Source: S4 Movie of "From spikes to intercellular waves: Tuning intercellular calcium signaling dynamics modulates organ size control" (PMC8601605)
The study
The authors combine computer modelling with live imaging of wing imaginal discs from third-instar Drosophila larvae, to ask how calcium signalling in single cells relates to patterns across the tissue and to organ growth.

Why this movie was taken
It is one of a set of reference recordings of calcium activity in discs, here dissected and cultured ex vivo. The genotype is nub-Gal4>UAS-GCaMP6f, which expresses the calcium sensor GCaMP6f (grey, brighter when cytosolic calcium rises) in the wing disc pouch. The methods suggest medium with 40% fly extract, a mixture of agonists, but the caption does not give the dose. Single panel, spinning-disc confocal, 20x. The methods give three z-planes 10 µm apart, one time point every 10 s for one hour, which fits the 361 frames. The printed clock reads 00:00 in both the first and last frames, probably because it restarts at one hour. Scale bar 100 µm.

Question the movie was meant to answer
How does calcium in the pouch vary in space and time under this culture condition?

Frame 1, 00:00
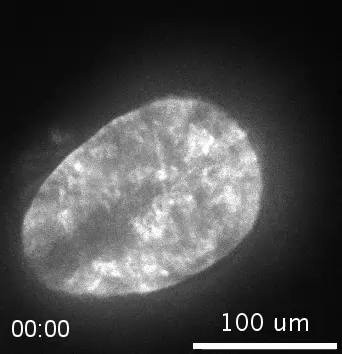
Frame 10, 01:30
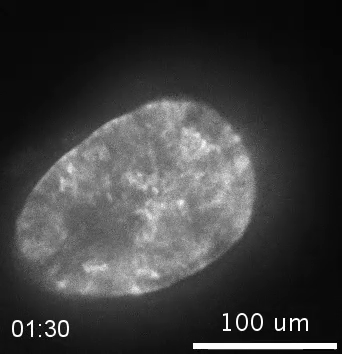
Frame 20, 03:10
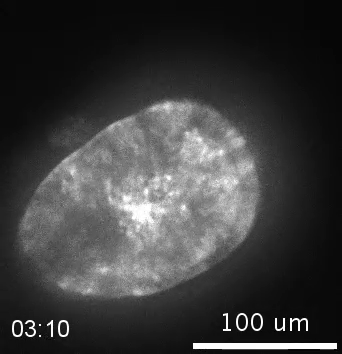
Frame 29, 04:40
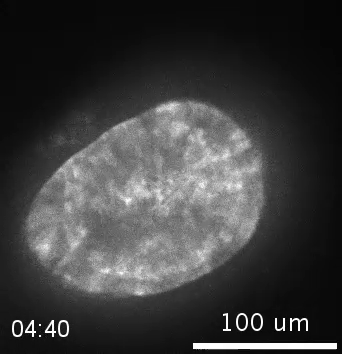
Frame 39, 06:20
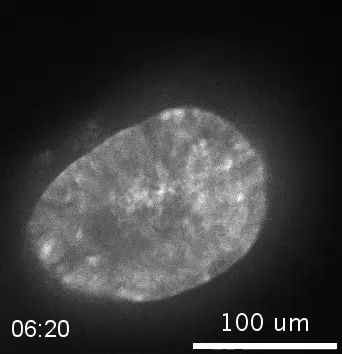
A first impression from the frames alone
Cells switch from a steady intermediate calcium level to deep on-off cycling near 27 min. Seen: in the kymograph the broad-end margin is a nearly uniform mid-grey until about frame 165. It then alternates between darker and brighter states than before, with the first deep low near frames 165-170. Inference: the change is more than growing waves. The early state looks like a tonic or unresolved asynchronous elevation that gives way to synchronised relaxation cycles, as expected if drive, coupling or refractoriness crosses a threshold, or if previously out-of-step cells phase-lock. The fairly abrupt onset makes slow bleaching an unlikely cause.

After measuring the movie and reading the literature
Calcium in fly wing discs starts cycling late
In one cultured fly wing disc, much of the measured tissue holds a fairly steady calcium signal for about 27 minutes and then begins deep dips and rises about every 6 minutes in growing patches, a delayed start already described for discs given fly extract.

What cannot be tested comes first. This is one disc, without a membrane marker, a reference fluorophore or a pre-extract baseline. Whether single cells were flat or cycling out of step in the first 27 minutes is therefore open, as is every mechanism.

At the scale of small cell groups the change is real. I registered the drifting disc and followed 304 regions of the pouch. Calcium swing was larger in frames 171-270 than in 41-140 in 290 of 304 regions, and more than 1.5 times larger in 224; at the broad end it was 59 and 56 of 59. Unregistered regions agree, 132 of 135. Deep lows appeared in 3-21 of 304 regions in five earlier test windows and in 187 of 304 in frames 141-190. A rhythm beyond noise was present in 13 of 304 regions before, which is chance, and in 177 of 304 after, with a period near 6.3 minutes. Lows became deeper and peaks brighter, with constant background, so bleaching and display scaling do not explain it.

Several measurements limit the claim. Onset is staggered: median first deep low at frame 171 in mid-pouch, 196 at the broad end and 249 at the narrow end. Fourteen regions show no increase, and 127 no significant late rhythm. The movie's first minutes are also active. Correlation grows locally but turns negative beyond 100 µm, so the tissue does not synchronise as a whole. Static texture changes around the transition, so a shift of focus may contribute, though not produce recurring moving domains. The narrow end's mean signal hints at an earlier rhythm, but only 3 of its 34 regions show it singly, so I give that little weight.

S3 and S18 cycle deeply from the start; no second ex vivo fluttering movie exists.

The source paper calls this state fluttering and ties it to 40% extract. Its Figs 1 and 2 and S13 Fig, the passages read and the searched letters describe no change within a recording, although the fluttering simulation begins disordered.

Balaji and colleagues (PMC5317010) already reported the sequence: extract raises calcium uniformly, oscillation follows only after a lag, patches drop deeply, and coordinated domains grow. They also raised both readings, refractoriness with coupling and unresolved early oscillations. My best reading, inferred, is that this movie shows that known delayed onset, probably at a higher dose. Nothing beyond it is established here.

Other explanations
1. Phase-locking of unresolved cells already cycling out of step, without amplitude change. For: local correlation rises; narrow-end mean has a weak early rhythm. Against: at ROI scale only 13 of 304 ROIs show early rhythm, and broad end 1 of 59; the swing ratio is nearly the same at sigma 2.5 px (3.0) and 10 px (3.2), whereas averaging out-of-step cells should make the coarse ratio clearly larger. This is weak evidence below about 2 µm or in the light path. About 0.25; needs single-cell traces, not possible here.
2. A threshold crossing that starts oscillation. For: near-absence of early rhythm in ROIs, then 177 of 304. Against a single global threshold: onset staggered over about 13 min. Mechanism untested; may coexist with the best explanation. About 0.35 for parts of the tissue.
3. Focus or tilt change as main cause. For: drift, fold entering view, lower-edge sharpness rising near frame 120 (noisy), and static-texture correlation between 40-frame medians dipping to 0.44 and 0.42 around frames 120-240 against 0.66-0.88 on most other pairs (0.46 for the earliest), so a change of optical section is not excluded. Against: texture contrast changes little (0.051-0.062 across the transition) and moving, recurring dark and bright domains with about 6 min period are not a focus effect. About 0.1 as main cause; may add to contrast.
4. Bleaching or display scaling: under 0.03 (later peaks brighter, background constant).
5. Drift through the fixed kymograph line: shapes the early kymograph, but the change is present in registered and unregistered ROIs. Under 0.05.

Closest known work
PMC5317010 (Balaji et al., Sci Rep 2017), opened: 5% extract causes a uniform GCaMP rise; waves 'only arise with time'; after 30-60 min groups of cells drop, rise and oscillate between both levels, with a 'gradual rise in the degree of coordination between increasingly larger domains'. Its discussion raises unresolved uncoordinated oscillations in the lag. Same: plateau, lag, deep lows, oscillation, growing domains, both competing readings. Different: lower dose, PBS baseline shown. Left as new: at most a case at a probably higher dose, plus regional order within the pouch (n=1). PMC4980486, opened at passages: slow ex vivo waves, no such onset in what I read. PMC8601605, source, read in passages.

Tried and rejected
Polar contour tracking failed once the fold entered view. First registration returned no output; a faster one worked, imperfect before about frame 50 and near 343. Thresholded mask area swings with calcium, not used. Averaged spectrum peaks at 6.56 min both early and late, but the early rhythm is at chance per ROI, so I no longer claim an early rhythm beyond a weak regional one. My earlier 19% false-positive control for deep lows used a mismatched, backward reference; matched forward controls give 3-21 of 304. Fig 1C not matched to S4. Cell-scale structure function inconclusive. Global synchronisation rejected: long-range correlation turns negative.

